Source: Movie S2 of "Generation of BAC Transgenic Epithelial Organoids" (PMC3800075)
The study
The authors work on delivering bacterial artificial chromosomes (BACs, over 100 kb, able to carry a whole gene with its own regulatory regions) into cultured mouse and human intestinal organoids. Organoids are three-dimensional epithelial structures grown in matrigel with defined growth factors; fluorescently tagged BACs are meant to serve as live reporters.

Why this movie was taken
It is a proof-of-concept time-lapse of one reporter line. A mouse small-intestinal organoid carries a BAC with the beta-tubulin gene TUBB5 fused to GFP; green reports tagged tubulin, a major constituent of microtubules. There is no other marker. Imaged on a spinning disk confocal microscope and processed in Volocity 3D software; single panel. The caption gives 51 h at 2.2 frames per hour (about 27 min apart). No clock or scale bar is visible in the two frames checked. The file has more distinct frames than that rate predicts, and the reason is not stated, so frame-to-time conversion is uncertain.

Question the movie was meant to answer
What can be followed in a living organoid over about two days with this reporter, in its overall size and shape, its individual cells, and where the tubulin signal lies?

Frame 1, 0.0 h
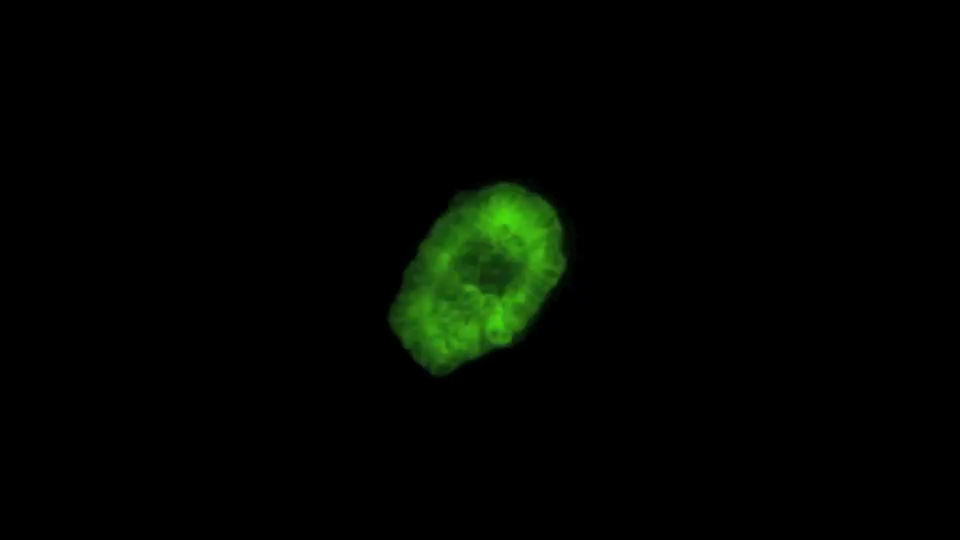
A mouse intestinal organoid is a closed epithelium: its cells' apical faces line a central lumen and their basal faces meet the matrigel. In such cultures generally, stem and Paneth cells occupy crypt-like buds, dividing daughters supply absorptive and secretory cells, and worn-out cells are shed into the lumen. TUBB5-GFP, carried on a BAC with the gene's own regulatory regions, marks both microtubules and unpolymerised tubulin. In polarised epithelia, microtubules mostly run along the apical-basal axis, anchored near the apex, and are rebuilt into spindles at mitosis. The movie tests whether growth, shape and single-cell behaviour can be followed with this reporter for two days.

The organoid now is a compact, slightly elongated body without distinct buds, its thick wall surrounding one dim lumen. Cells throughout the wall carry the reporter, though unevenly. Several contain dark, rounded centres, probably nuclei that exclude tubulin. Along much of the wall the signal is stronger toward the lumen than at the basal rim, as expected if tubulin is concentrated apically, although overlapping cells in depth could add to this. Rounded cells bulge at one side of the lumen; they may be rounding for division, being extruded or simply seen end-on. I cannot identify a clear spindle.

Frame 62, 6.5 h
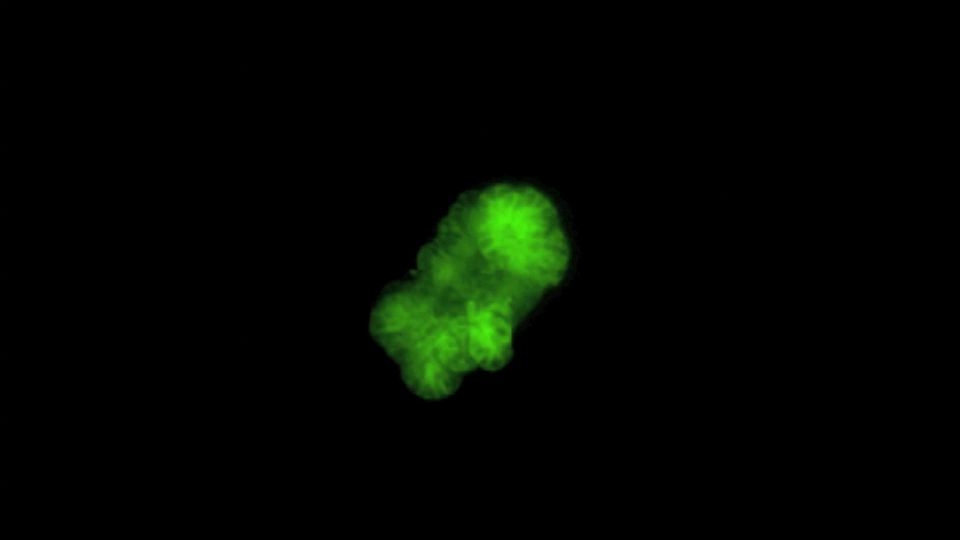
The epithelium is folding into buds: the smooth oval has become a large dome at one end and several rounded lobes at the other, joined by a dimmer middle. The clefts deepen gradually, becoming clear by about 4 h. Only a modest increase in outline accompanies this, so the existing cells are probably changing shape, with division contributing less over so few hours.

Within the lobes, elongated cells fan out around tubulin-rich centres, as expected if narrow apices converge while broader bases bulge into the matrigel. In other intestinal organoids, actomyosin-driven apical constriction and loss of lumen fluid help crypts bud. Here the dark central lumen becomes smaller and less distinct, which fits, but rotation or a shifted focal plane could also obscure it. The stronger dome signal may reflect crowded apices rather than more tubulin.

The rounded cells noted beside the lumen adjoin what is now a radial bud, so early budding explains that region better than extrusion.

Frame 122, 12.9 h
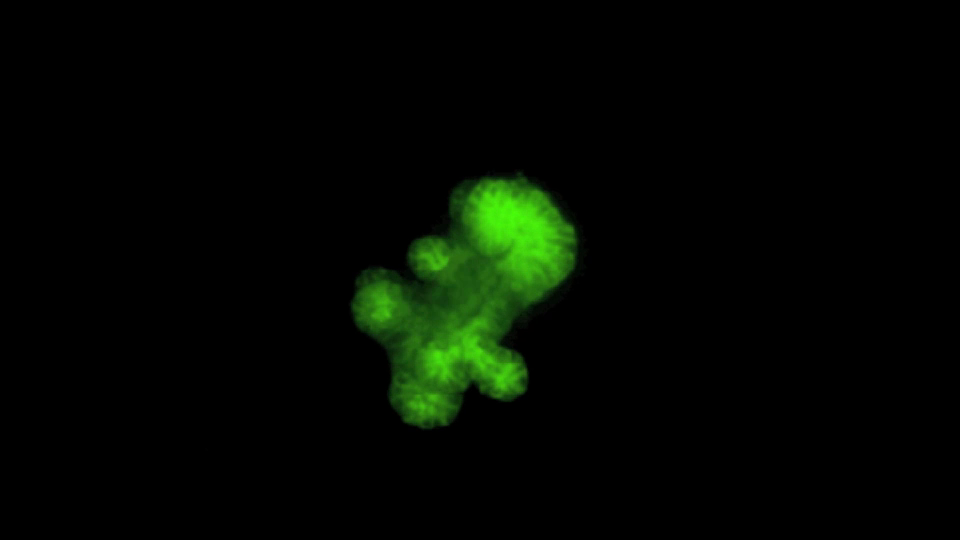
The buds are growing out into crypt-like arms: what were shallow lobes now have rounded tips joined to the body by narrower necks. The change is gradual. The small side bud separates most clearly from the body, while the lower buds push steadily farther into the matrigel. The whole organoid now reaches farther out, so cell division has probably joined cell-shape change. In other intestinal organoids, stem cells and their fast-dividing daughters drive such elongation, but I can follow no mitosis here.

Tubulin stays concentrated along the buds' cores, with elongated cells radiating toward their basal rims. In one lower bud, the tubulin-rich core lengthens into a band running back through the neck. This fits apices lining a narrow lumen that remains connected to the body, though the opening itself is not resolved.

The dome's radial epithelium has also broadened into a bean shape, perhaps a second bud beginning. The body between buds stays dim, either because its cells are flatter or because it lies in a different plane.

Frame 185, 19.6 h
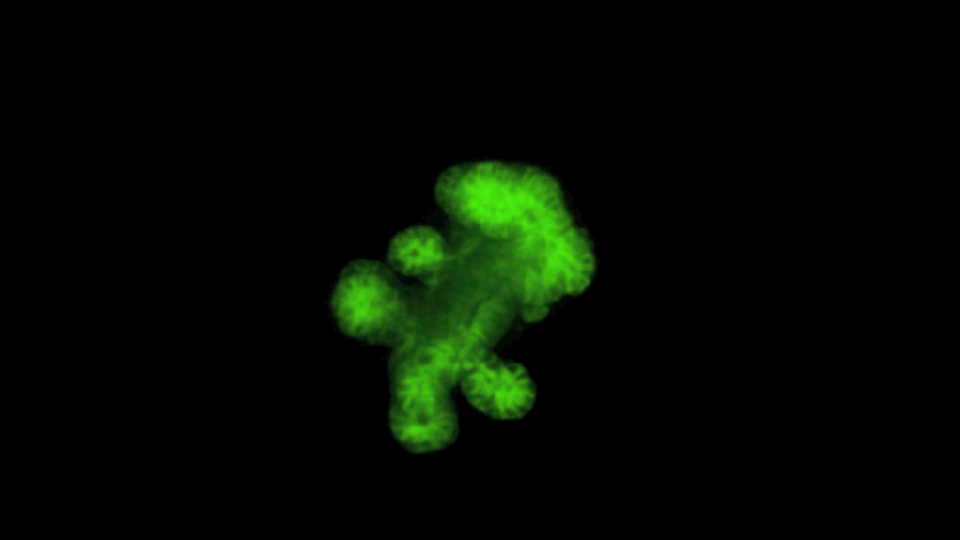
The crypt-like arms keep lengthening, and the dome is becoming two buds. Its bean-shaped epithelium has steadily drawn out into two lobes joined by a curved bridge, supporting the earlier suggestion of a second bud. The small side bud is clearly broader, so its growth probably includes added cells as well as reshaping, though I still cannot follow a division.

The two neighbouring tubulin-rich centres at the lower end now form one continuous core along a single elongated arm. They were probably parts of one folded crypt that has straightened or come into the same plane, rather than two buds fusing.

Small dark centres ringed by tubulin appear in the side bud by about 17 h and near this arm's tip by about 18.6 h. They fit narrow lumens seen end-on, with apices facing inward, but a rounded cell could look similar. A small rounded protrusion also persists on the dome's flank from about 15 h, perhaps a new bud or basally displaced cells.

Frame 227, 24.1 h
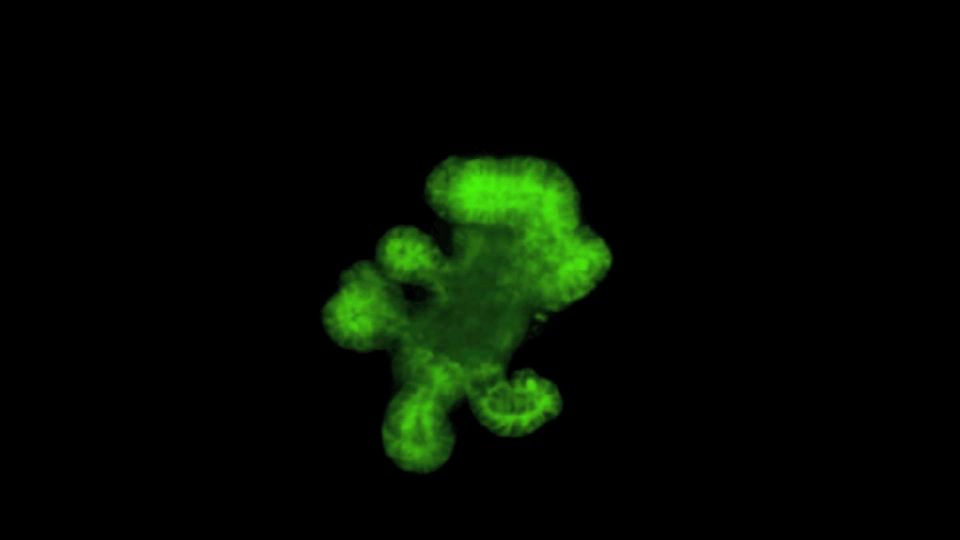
The crypt-like arms are opening internal lumens. In the lower arm nearest the dome, a compact tubulin-rich core acquires a small dark centre by about 20 h, which widens into a broad cavity by about 22 h. By 24 h its tubulin-rich apical edge forms a sharp curved line, with elongated cells reaching from it to the basal rim. Fluid secretion into the lumen could drive this, though some rotation into the focal plane could contribute. The faint texture across the cavity may be wall cells seen face-on or shed contents. A cleft also deepens on this arm's body-facing side, so its wall is folding.

In that folded wall, one compact, tubulin-rich cell stands out at 24.1 h but not in the images about 27 minutes before. In intestinal organoids, dividing cells lose their columnar shape and round up toward the lumen (PMC5702049), so this may be a mitosis, but no spindle is resolved and a dying cell could look similar.

In the neighbouring arm, two tubulin-rich bands now flank a dimmer axis, supporting a lumen there. The dim body broadens, perhaps because its cells are stretched around accumulating fluid.

The dome's flank protrusion shrinks to a small fragment by about 21 h, so it was probably extruded or dying cells rather than a new bud.

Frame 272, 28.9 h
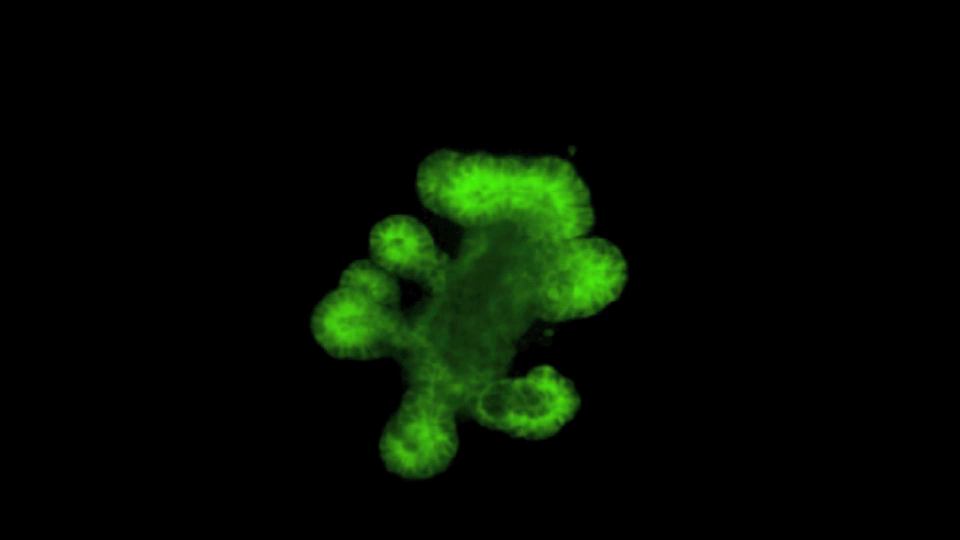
The organoid is sorting into thick-walled crypt-like buds around a thinner-walled body. In the lower arm nearest the dome, the cavity extends toward the neck, where a round, dark chamber edged by only a thin rim becomes clear from about 27 h. The wall around the tip stays thick and tubulin-rich. Fluid pressure may be stretching neck cells flat while the tip's tall, probably proliferating cells resist, although an oblique section could exaggerate the contrast. On the body-facing side, the folded wall now bulges outward as a small knob, possibly a secondary bud.

A cleft deepens between the dome's bent arm and its flank, leaving that flank as a rounded bud by 28 h. Across the organoid, the small lobe beside the largest side bud also becomes more distinct. Such branching resembles crypt fission, but I cannot tell whether one crypt split or neighbours emerged separately.

The lower arm's paired apical bands give way to a radial pattern with a small dark centre, probably its lumen cut at another angle.

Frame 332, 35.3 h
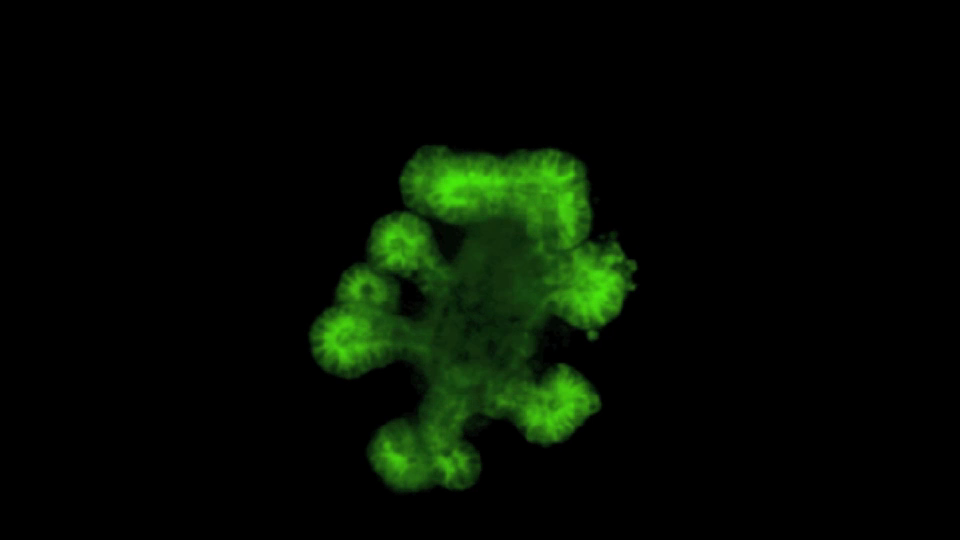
One crypt-like bud is splitting in two. In the lowest arm the apical tubulin forms two separate maxima by about 30.4 h, the tip broadens, and a basal cleft becomes clear between them at about 32.6 h. By 35 h two unequal lobes share one stalk, each with cells radiating from its own apical centre. In tissue, crypt fission likewise begins with a widened base and a branching lumen (PMC4922642). This is the clearest fission-like event so far, because a single tip can be followed as it divides, though a daughter rotating into the plane could contribute.

The neighbouring arm loses its cavity between two successive images, at about 30.7 h, leaving a compact tip on a faint neck. Bright, rounded bodies line the cavity just before, at 30.3 h, perhaps rounded wall cells. The tip's outline barely changes and no other bud changes unusually in that step, so the whole organoid did not shift focus. Lumen fluid may have drained into the body, letting the stretched wall recoil, but a local tilt of this arm could look as abrupt. The folded knob then blends into the tip, weakening the secondary-bud reading.

The dome's flank bud sheds or blebs small rounded bodies from its basal surface from 32 h, probably dying or displaced cells. Across the organoid, the small lobe shows a persistent ringed lumen from 31 h.

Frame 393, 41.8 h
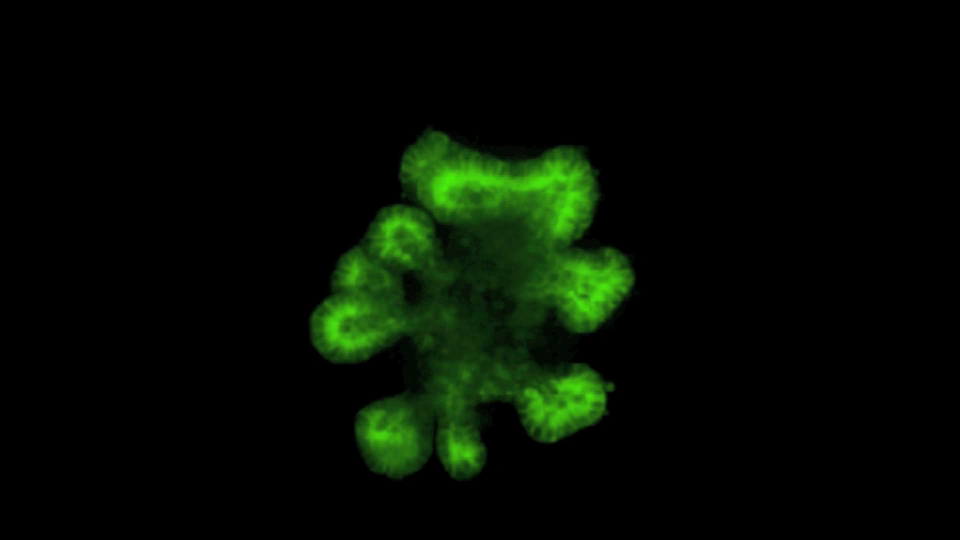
The split lowest arm has become two separate crypt-like buds. The cleft between its lobes deepens gradually, and by about 41 h a clear gap divides them. The smaller daughter stays on the stalk, while the larger one enlarges by roughly a tenth in outline, probably by cell division, with no junction to that stalk visible in this plane. Either fission has run down to the body, or the larger lobe always had its own neck at another depth, which weakens my single-tip reading. The organoid's overall reach, by contrast, grows by only a few per cent, so reshaping now outpaces outward spread.

Elsewhere, lumens become clearer. In the largest side bud, the tubulin-rich apical edge opens from about 37 h into a U around a dim cavity facing the neck; the nearby round bud's ring also widens. Fluid secretion could explain both, although slight rotation might contribute.

The dome's far end pushes out a knob, perhaps another bud. The flank bud becomes two-lobed as its basal bodies largely disappear after 40 h, so their loss did not visibly halt its reshaping. Within that bud, one cell at 41.0 h is round and exceptionally tubulin-rich, absent from the image before; it may be rounding for mitosis, though no spindle or daughter pair can be made out.

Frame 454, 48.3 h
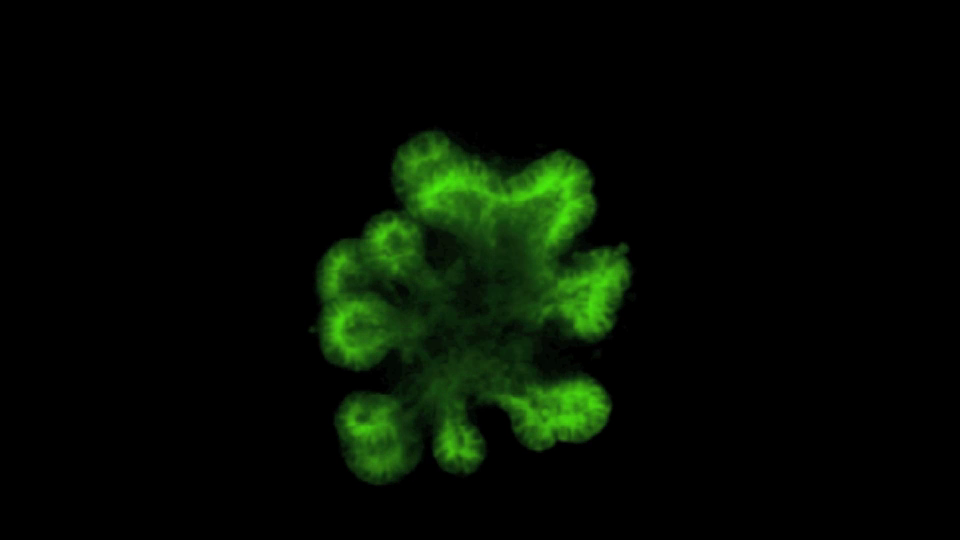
Crypt-like buds are branching again, with tubulin-rich apices reorganising inside as clefts form outside. The lower arm nearest the dome develops a basal notch by about 45 h, separating a small lobe from its enlarging tip. The dome's outer surface folds inward too, bending its apical bridge into a V. The knob at its far end hardly lengthens, but becomes more sharply set off and gains its own tubulin-rich band, strengthening the new-bud reading.

The lowest arm's larger daughter opens a small, ringed lumen from about 45 h. A second tubulin-rich region lies toward its far end, with a shallow waist between, so it may be starting another split, although two overlapping buds could look similar. Its stalked sister becomes rounder and opens a dark centre at about 44.6 h, which narrows to a faint slit and is clear again by 47 h, probably a lumen tilting within the plane.

Beside that lumen, one cell becomes a smooth, tubulin-filled ovoid at 46.7 h and is gone in the next image, about 27 minutes later. This is the strongest candidate so far for a cell rounding up to divide, since in intestinal organoids mitosis can run from metaphase to separated daughters in under half an hour (PMC5702049). A dying or passing cell is not excluded.

The small side lobe widens into a crescent of tall cells facing the body, probably through growth plus rotation. The thin body dims slightly further, and small bodies reappear on the flank bud, so shedding probably continues alongside growth.

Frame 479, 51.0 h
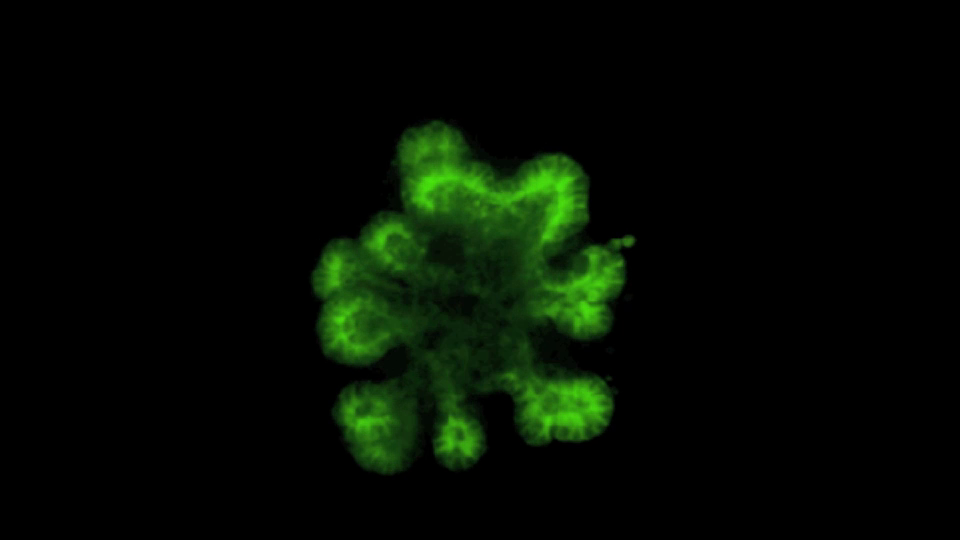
The flank bud is dividing into two crypt-like lobes. Its single tubulin-rich apical band breaks into two centres with cells radiating around each, and by 51 h a cleft indents the basal surface between them. This last step is quick, so slight rotation may sharpen it. Small bodies also move away from the bud's basal side after 50 h, so shedding, probably of dying cells, continues alongside branching.

The stalked bud's lumen stays open and becomes a rounder, complete ring from about 49.7 h, supporting the reading that it was only tilting before. In the lower arm nearest the dome, apical bands again flank a dimmer axis, probably a lumen returning to the plane or refilling, while its basal notch persists. The dome's knob reaches farther out by 49 h, too abruptly to be growth alone, so part of this is probably a change in its tilt.

Over two days, the reporter has followed a smooth cyst becoming a thin-walled body with many thick-walled buds, and tubulin stayed enriched apically. A few cells became briefly round and tubulin-rich, the best being at 41.0 and 46.7 h, but I could not resolve a spindle or follow one into two daughters, so proliferation remains inferred from growth and these candidates.

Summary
The organoid is a closed epithelium whose cells turn their apices toward a lumen and their bases toward the matrigel. TUBB5-GFP, as polymer or free tubulin, fills the cells and is enriched apically. Over 51 h, a smooth cyst became a thin-walled body bearing many thick-walled, crypt-like buds.

Folding formed lobes by about 4-6.5 h, probably mainly through cell-shape change. By 12.9 h buds had necks and were elongating, so added cells probably contributed. Lumens opened in buds from about 20 h, and a chamber near one neck was thin-walled by 27-29 h. That bud's cavity vanished between two successive images at about 30.7 h, through drainage or a local tilt of the arm.

Branching followed. In the lowest arm, two apical centres were present by 30.4 h, a basal cleft was clear by 32.6 h, and the lobes were separate by about 41 h. The dome bent and grew a knob, and the flank bud became two-lobed by about 41 h and deeply cleft at 51 h. Outward spread nearly stopped after about 36-38 h while branching went on. Small bodies, probably dying cells, left some basal surfaces meanwhile.

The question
The movie answers it largely for the tissue and partly for cells. Overall size and shape are followed clearly: the organoid's longest span in view grows about 1.8-fold and its outline area about 2.9-fold, mostly before 36 h, and 12.9, 28.9 and 41.8 h show budding and branching. Tissue-scale tubulin location is also clear, with apical bands or rings in buds at 28.9, 41.8 and 51 h. Individual cells are only partly followed. Elongated cells and probable nuclei are visible, and a few cells become briefly round and tubulin-rich (24.1, 41.0 and 46.7 h), as expected of mitotic rounding. I could not follow one into two daughters, resolve microtubules or identify a spindle, so division remains inferred. Each distinct image is held for about four frames, giving one new image about every 27 minutes, which agrees with the stated rate; times are therefore good to about half an hour, but mitosis can fall between images. One reporter in a single view leaves rotation and depth changes unresolved.

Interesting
1. The body dims while buds stay bright (12.9-51 h). Its signal falls about threefold, whereas the dome's apical signal falls by under a fifth, so bleaching alone cannot explain it. Body cells may flatten or lie out of plane, or crypt cells may express more TUBB5. In the companion histone movie, body nuclei are widely spaced and bud nuclei closely packed, which favours flattening without excluding expression. Test with a constitutive membrane reporter in full z-stacks, endogenous TUBB5 staining and Ki67.

2. One bud's cavity disappears within about half an hour (30.7 h), while the other buds show no unusual change and the tip keeps its outline. Lumen fluid may drain into the body and let the wall recoil. A whole-field focus jump is unlikely, but a local tilt is not, so confidence is moderate at best. Test with fast volumetric imaging, a lumen dye, and forskolin or CFTR inhibition to alter secretion.

3. Tubulin-rich apical centres divide as buds split. In the lowest arm, two apical centres appear about 2 h before the basal cleft is clear (30.4 and 32.6 h), so apical reorganisation may guide the cleft; tissue crypts likewise begin fission with a branching lumen (PMC4922642). I am moderately sure of this order in one bud, and cannot order the flank bud's quicker split (to 51 h). Test with three-dimensional imaging of apical, basal and Paneth-cell markers, plus local myosin inhibition.

